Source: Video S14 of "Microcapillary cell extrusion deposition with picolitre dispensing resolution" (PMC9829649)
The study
The authors built a dispenser in which a piezoelectric actuator moves a steel plunger in small steps inside a pulled glass microcapillary. They film the tip while it handles ink, suspended 3T3 mouse fibroblasts or dense cell pellets, to test how well dispensing can be controlled.

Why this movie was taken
It is most likely the test of handling individual cells with a narrow tip, in which the plunger can be driven forward (injection) or backward (aspiration). The vertical glass tube is the pulled microcapillary tip, probably loaded with 3T3 cell suspension and immersed in liquid. Single panel, side view, transmitted/reflected light camera imaging; no fluorescent marker is described. Tip diameter, step number, step rate, surrounding liquid, frame interval and scale are not stated for this file.

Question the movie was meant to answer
How do individual cells in and around a narrow tip move over time as the dispenser is operated, and in which direction?

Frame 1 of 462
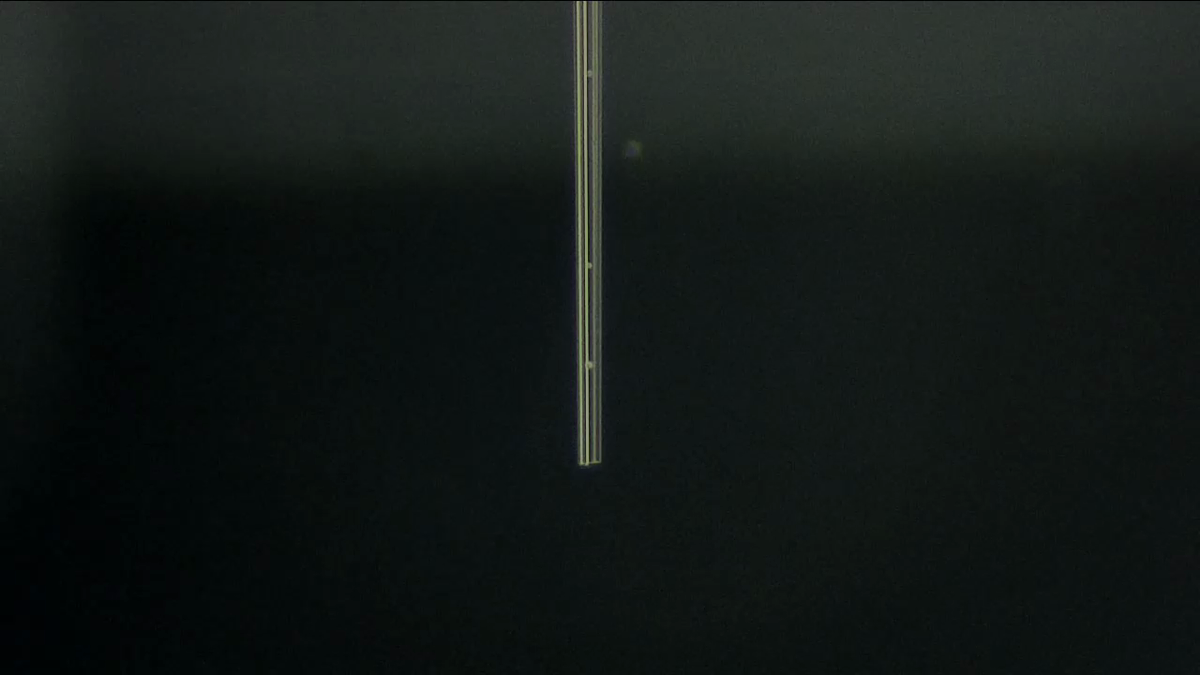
Fibroblasts, probably 3T3 cells in suspension, sit one at a time in the narrow bore of the glass capillary, like beads spaced along a thread of liquid. In culture, fibroblasts spread and crawl by gripping a surface through integrins, but cells lifted into suspension lose those contacts, and cortical actomyosin tension pulls them into spheres. Such cells do not swim. Their movement in the bore should therefore report the liquid around them: plunger-driven flow toward or away from the opening, plus slow settling, since cells are slightly denser than medium. At this scale flow is laminar and inertia negligible, so a cell should start and stop almost with the liquid, unless it sticks to the glass. The experiment asks whether small plunger steps can place or withdraw single cells.

At the start, three small, compact, light-scattering bodies are spaced along the bore, the lowest still well short of the open end, and no cell is visible in the liquid below the tip. Their roundness and size relative to the bore fit single detached cells, though debris cannot be excluded without a label. A blurred body beside the capillary is probably out of focus, its identity uncertain. One frame cannot reveal flow direction or cell viability.

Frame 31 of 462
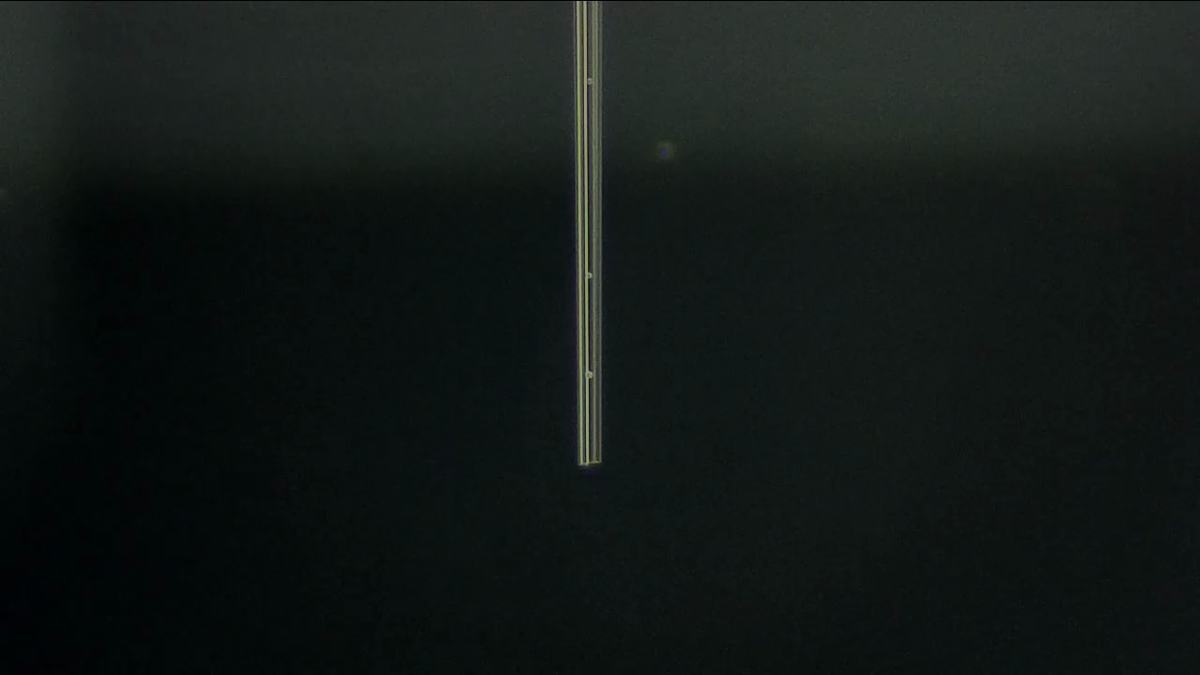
The liquid column in the bore is creeping toward the open tip and carrying its cells with it. All three advance by nearly the same small distance and keep their spacing, so none appears stuck to the glass, and the lowest covers only about a tenth of its distance to the opening. Their advance is fastest at the start and then slows. Settling alone should give a roughly steady speed that differs with cell size and density, so this shared slowing points to weak outward flow dying away. That could be pressure relaxing after an earlier forward plunger step, though a hydrostatic pressure difference could also contribute; the plunger is not visible.

Outside, the blurred body drifts steadily sideways, away from the capillary, with almost no sinking. It is therefore suspended material, possibly a cell, carried by a separate current in the bath, and its motion says little about flow in the bore. No cell has left the tip.

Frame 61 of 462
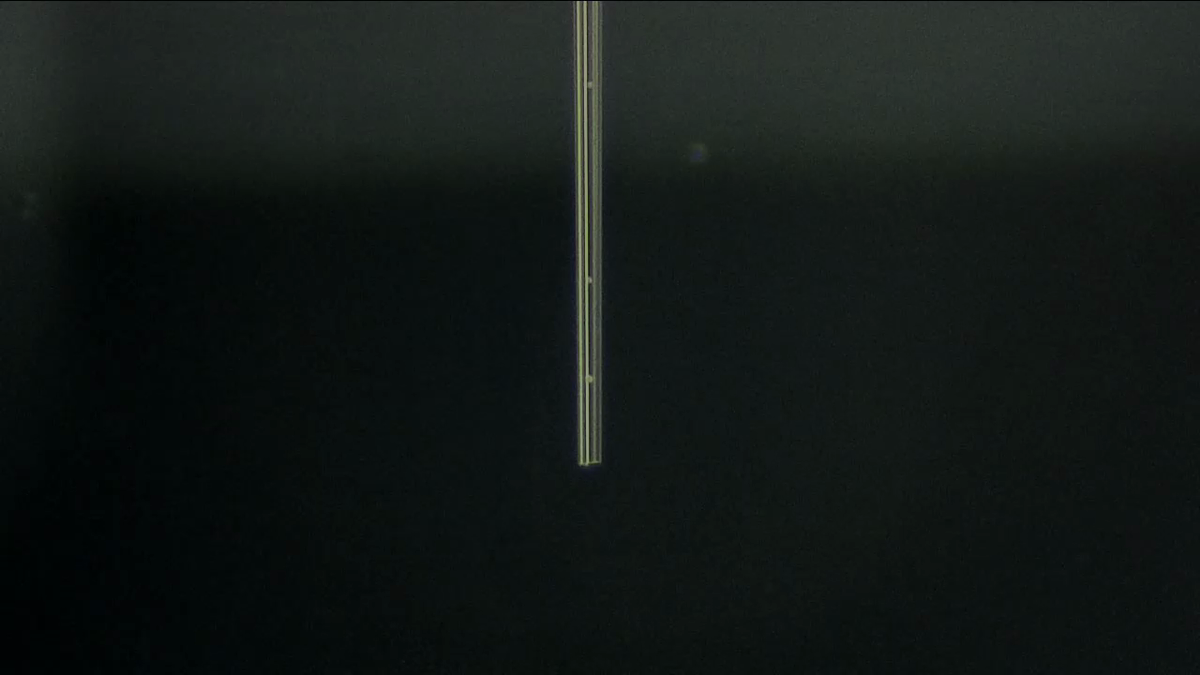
The liquid in the bore comes almost to rest, and its cells nearly stop with it, which supports the earlier reading of a dying outward flow. At the very end all three seem to shift toward the opening again. The step is small, but the lower two clearly make it together. If the cells were mainly settling they should keep sinking steadily, so a shared stall and restart points to the liquid being moved, perhaps by a new forward plunger step, though the plunger is not visible. Spacing stays almost unchanged and the cells stay compact, with no sign of adhesion to the glass.

Outside, the blurred body keeps drifting sideways at a steady rate while the bore cells stall. A second faint body enters from the opposite side, moving the same way while sinking. Both are therefore probably riding a broad bath current across the capillary, independent of the bore flow. No cell has been released.

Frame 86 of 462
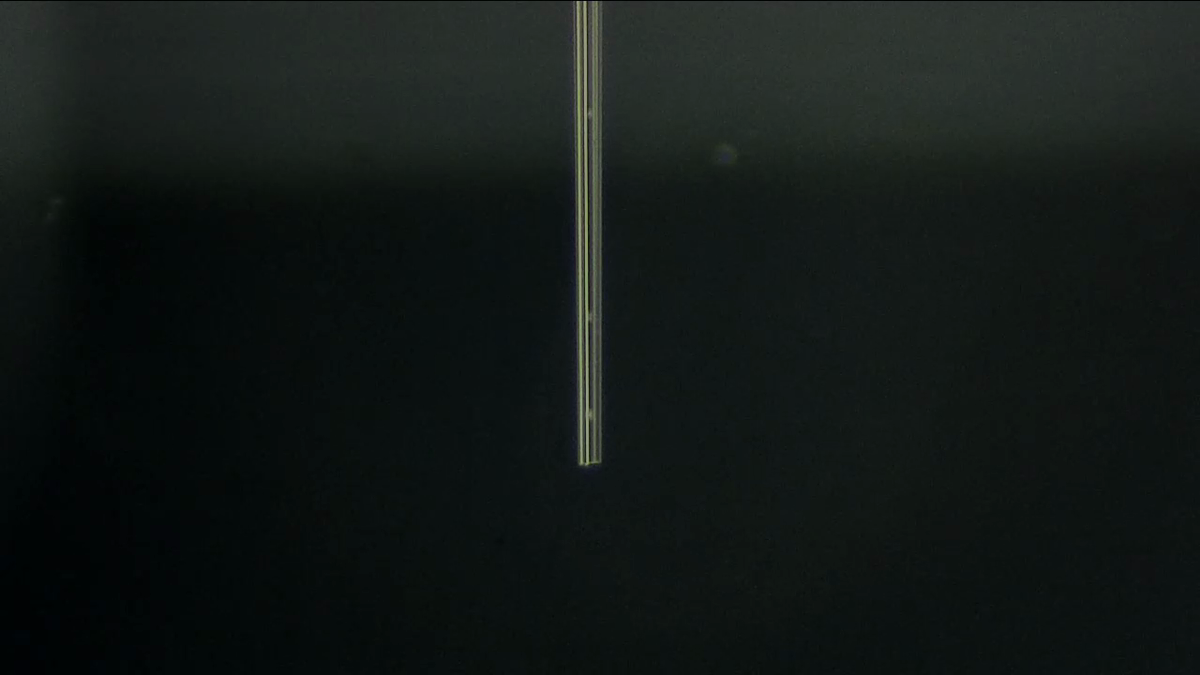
The liquid in the bore is now being driven outward continuously, and its cells ride with it toward the open tip. All three speed up together and keep quickening almost to the end of the interval, so the lowest cell covers roughly two-fifths of its remaining distance. A single plunger step followed by relaxation should fade, so this sustained, quickening flow revises the earlier single-step reading. A train of forward steps is more likely. The plunger is out of view, but the glass walls look slightly less sharp through most of the run, as they would if the actuator were shaking the tip.

The lower two cells keep their spacing, but the uppermost covers only about four-fifths as far and the gap to it widens. The pulled bore probably narrows toward the tip, which would speed the liquid there; a position nearer the wall would also slow the upper cell. The cells' fainter, stretched outlines are probably blur from movement or vibration rather than deformation.

Outside, both bodies keep their steady sideways drift, the second also sinking at about a fifth to a quarter of its sideways pace, so the bath current does not follow the bore flow. No cell has left the tip.

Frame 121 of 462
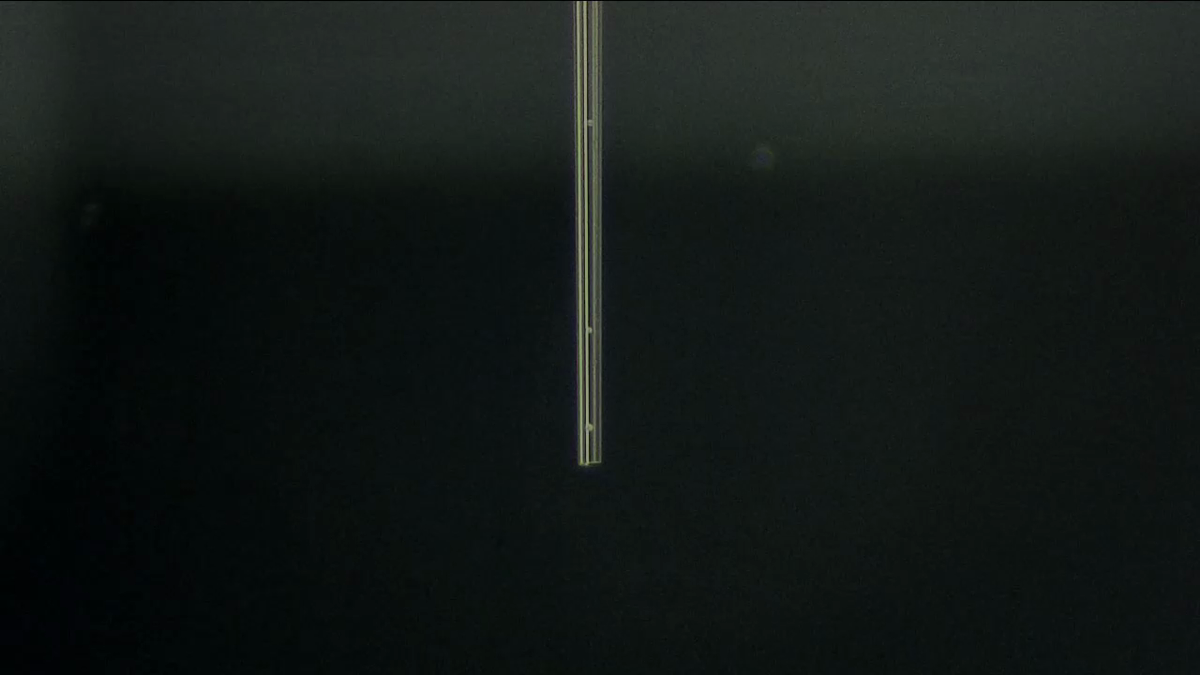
The outward flow in the bore dies away, and the liquid then begins to creep back up the capillary, carrying its cells with it. All three cells first slow together, with the lowest covering roughly a third of its remaining distance to the opening. They pause, then shift slightly inward over the last part of the interval. The reversal is small, but all three cells share it, and settling cannot lift cells denser than medium. The liquid itself is therefore probably being drawn back, most simply by a reversed plunger, though pressure relaxation is possible and the plunger is unseen.

The cells look compact and round again as they slow, supporting motion blur rather than deformation earlier. The uppermost cell again advanced less than the lower two, as a bore narrowing toward the tip would predict. None sticks visibly to the glass, and none has been released.

Outside, both bodies keep drifting sideways through the reversal, so the bath current remains independent of bore flow.

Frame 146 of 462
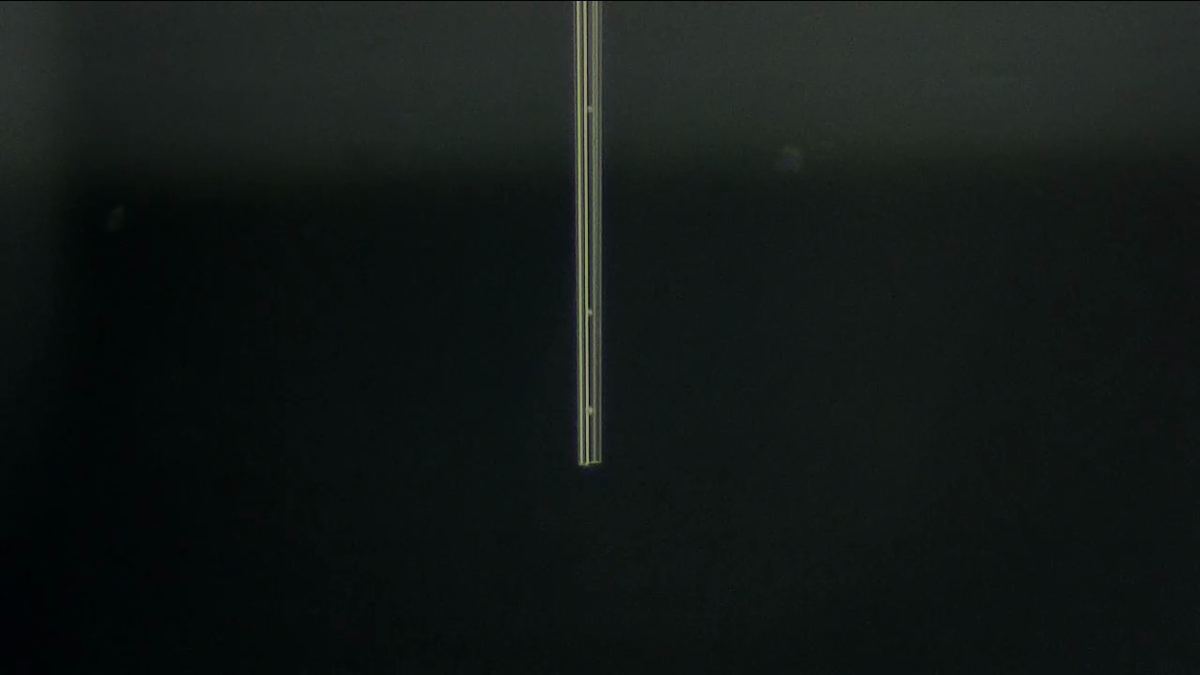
The liquid in the bore is now being drawn steadily inward, and all three cells ride back up the capillary with it. The lowest cell ends nearly half again as far from the opening as it began. The pace rises by about half early in the interval and then levels off. Relaxing pressure alone should die away to rest, so a lasting inward pull is needed. A reversed plunger, that is aspiration, is the likelier cause, with the slow rise probably showing a compliant dispenser; a steady passive back-pressure is also possible, and the plunger remains unseen.

The uppermost cell retreats only about three-quarters as far as the middle one, so the gap that widened during outward flow now narrows. Laminar flow retraces its path when reversed, so a narrowing bore or a position nearer the wall for the upper cell could both explain this. Faster settling of the lower cells could not, since it would hold them back on the way up.

The cells stay compact and none catches on the glass. Outside, both bodies drift sideways as before, showing no visible pull toward the tip.

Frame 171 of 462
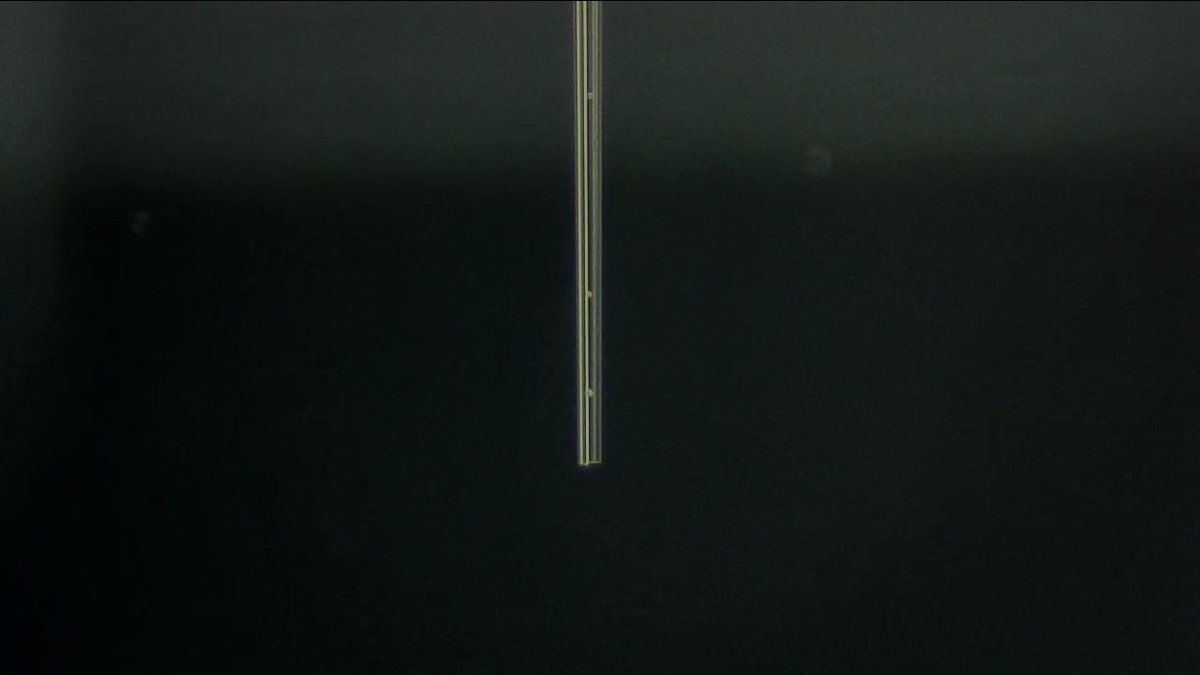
The liquid in the bore is still being drawn inward at an almost constant rate, easing only at the very end, and all three cells ride farther from the opening. The lowest ends about a third farther away than it began, having covered much the same distance as in the last interval. A pull held this long strengthens the case for ongoing plunger withdrawal over fading pressure, though a steady passive pull would look the same and the plunger is unseen.

The lower two cells hold their spacing, while the uppermost again moves about a quarter less. It has lagged in both directions, as expected if it sits in slower liquid, either where the bore is slightly wider or nearer the wall. Intermittent adhesion would probably give stops and jumps, and none is seen.

Outside, both bodies keep drifting sideways without turning toward the tip. Suction into such a small opening weakens steeply with distance, so it probably cannot overcome the bath current there. No new cell has entered.

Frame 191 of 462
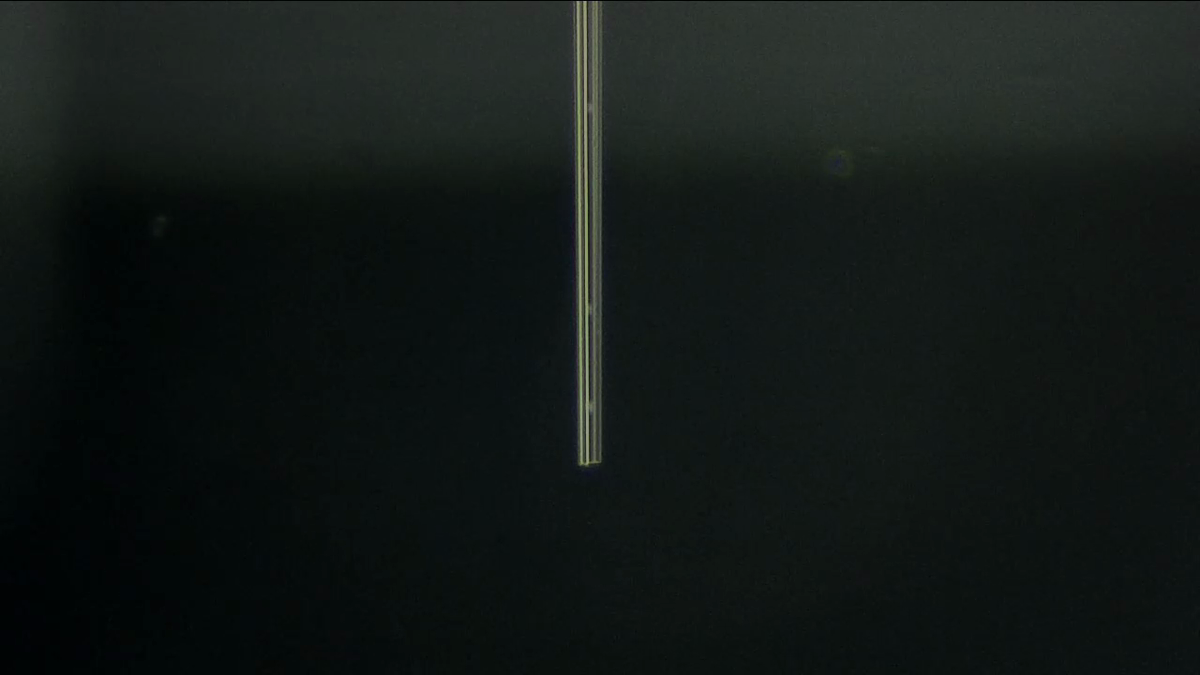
The liquid in the bore stops being drawn inward and turns outward again, carrying all three cells back toward the opening. The inward ride ends early in the interval, leaving the cells almost stationary. They then move outward together and quicken, and the lowest covers about a fifth of its remaining distance. Settling alone cannot explain this, because cells this small reach their settling speed almost at once. A switch from plunger withdrawal to forward drive is therefore most likely, though the plunger is unseen.

Liquid inertia is negligible here, so the gradual pickup probably reflects pressure building through slack or compliance in the dispenser, or a rising step rate. The uppermost cell again moves slightly less than the lower two, as it did in both earlier directions. The cells set off without a visible hitch, so the pause left none stuck to the glass.

Outside, both bodies keep drifting sideways through the reversal. No cell has been released.

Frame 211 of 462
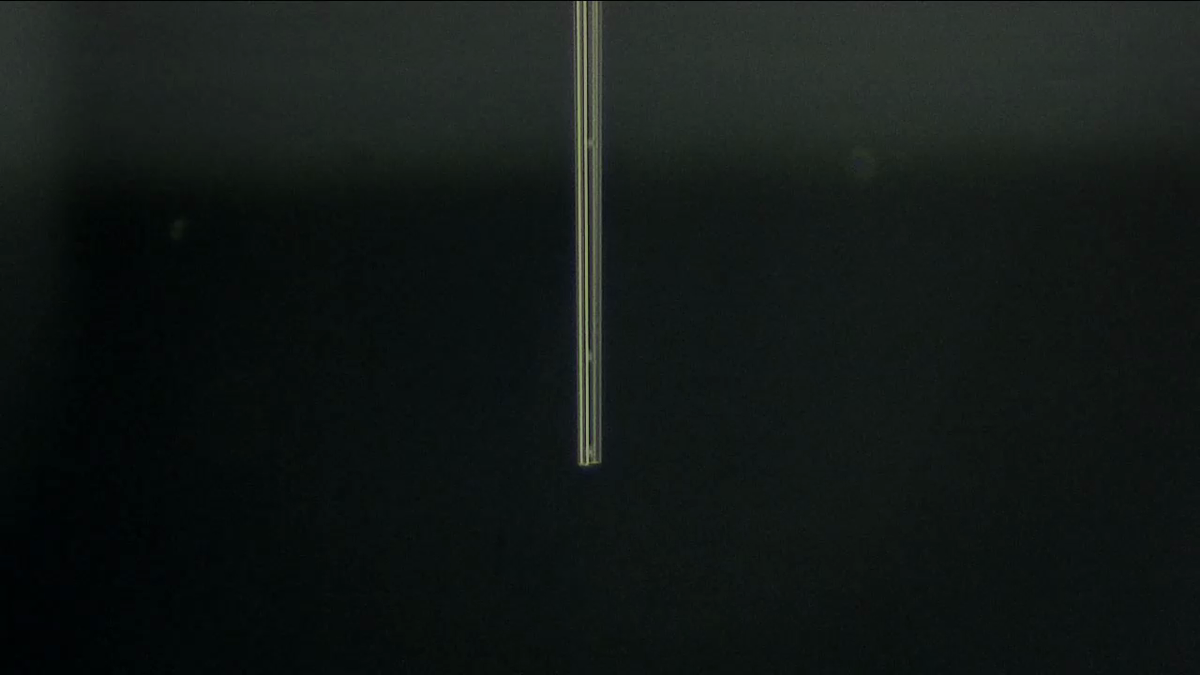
The outward flow has carried the lowest cell almost to the mouth of the capillary, so it is now positioned for release. It covers about four-fifths of its remaining distance and ends just inside the opening. All three cells quicken together to the fastest pace so far, then slow by about a third before the end. That fits a run of forward plunger steps that has just stopped or slackened, with pressure beginning to fall; the plunger remains unseen.

The lower two cells keep their spacing, while the uppermost moves only about three-quarters as far. The glass narrows visibly toward the tip, and if the bore narrows in proportion the liquid should run about an eighth slower around the uppermost cell than around the middle one. Taper could therefore account for roughly half of its lag, leaving slower flow near the wall as a likely partner. The lowest cell does not outrun the middle one despite sitting lower in the taper, perhaps because it looks the largest of the three and a cell that fills more of a bore falls behind the fast central stream.

The leading cell reaches the mouth without visibly catching on the glass, and none has been released. The outside bodies keep their sideways drift, so outflow from the tip does not visibly disturb the bath there.

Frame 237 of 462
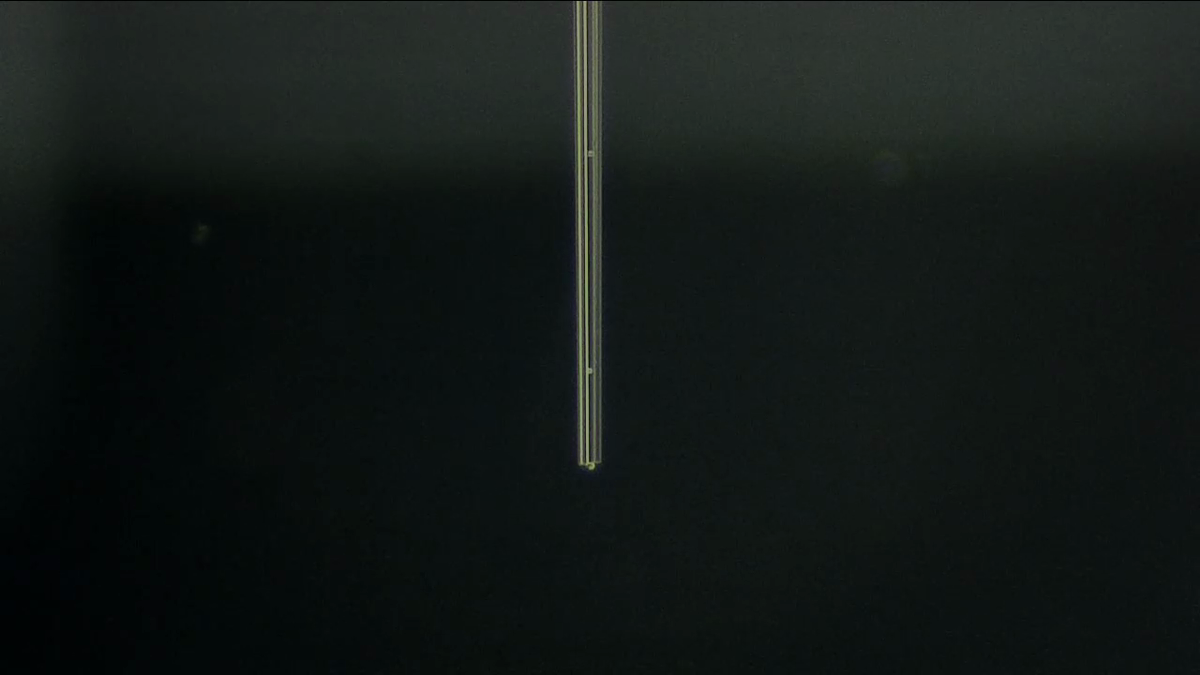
The outward flow carries the lowest cell through the mouth of the capillary and then dies away, leaving the cell poised at the rim. All three cells slow together and are almost still by about the middle of the interval, which suggests that forward plunger drive was stopped and the remaining pressure quickly ran down, though the plunger is unseen. The uppermost cell again covers about three-quarters of the distance of the other two.

The leading cell now projects beyond the glass but has not been released. Outside, both bodies keep drifting sideways, yet this cell neither drifts off with them nor visibly sinks. It may still sit partly in the mouth, sheltered by slow liquid next to the glass, or cling weakly to the rim. Its matching halt with the two cells still inside shows that lost flow, rather than adhesion alone, stopped it. The cell looks compact and round, with no sign of strain from passing the opening.

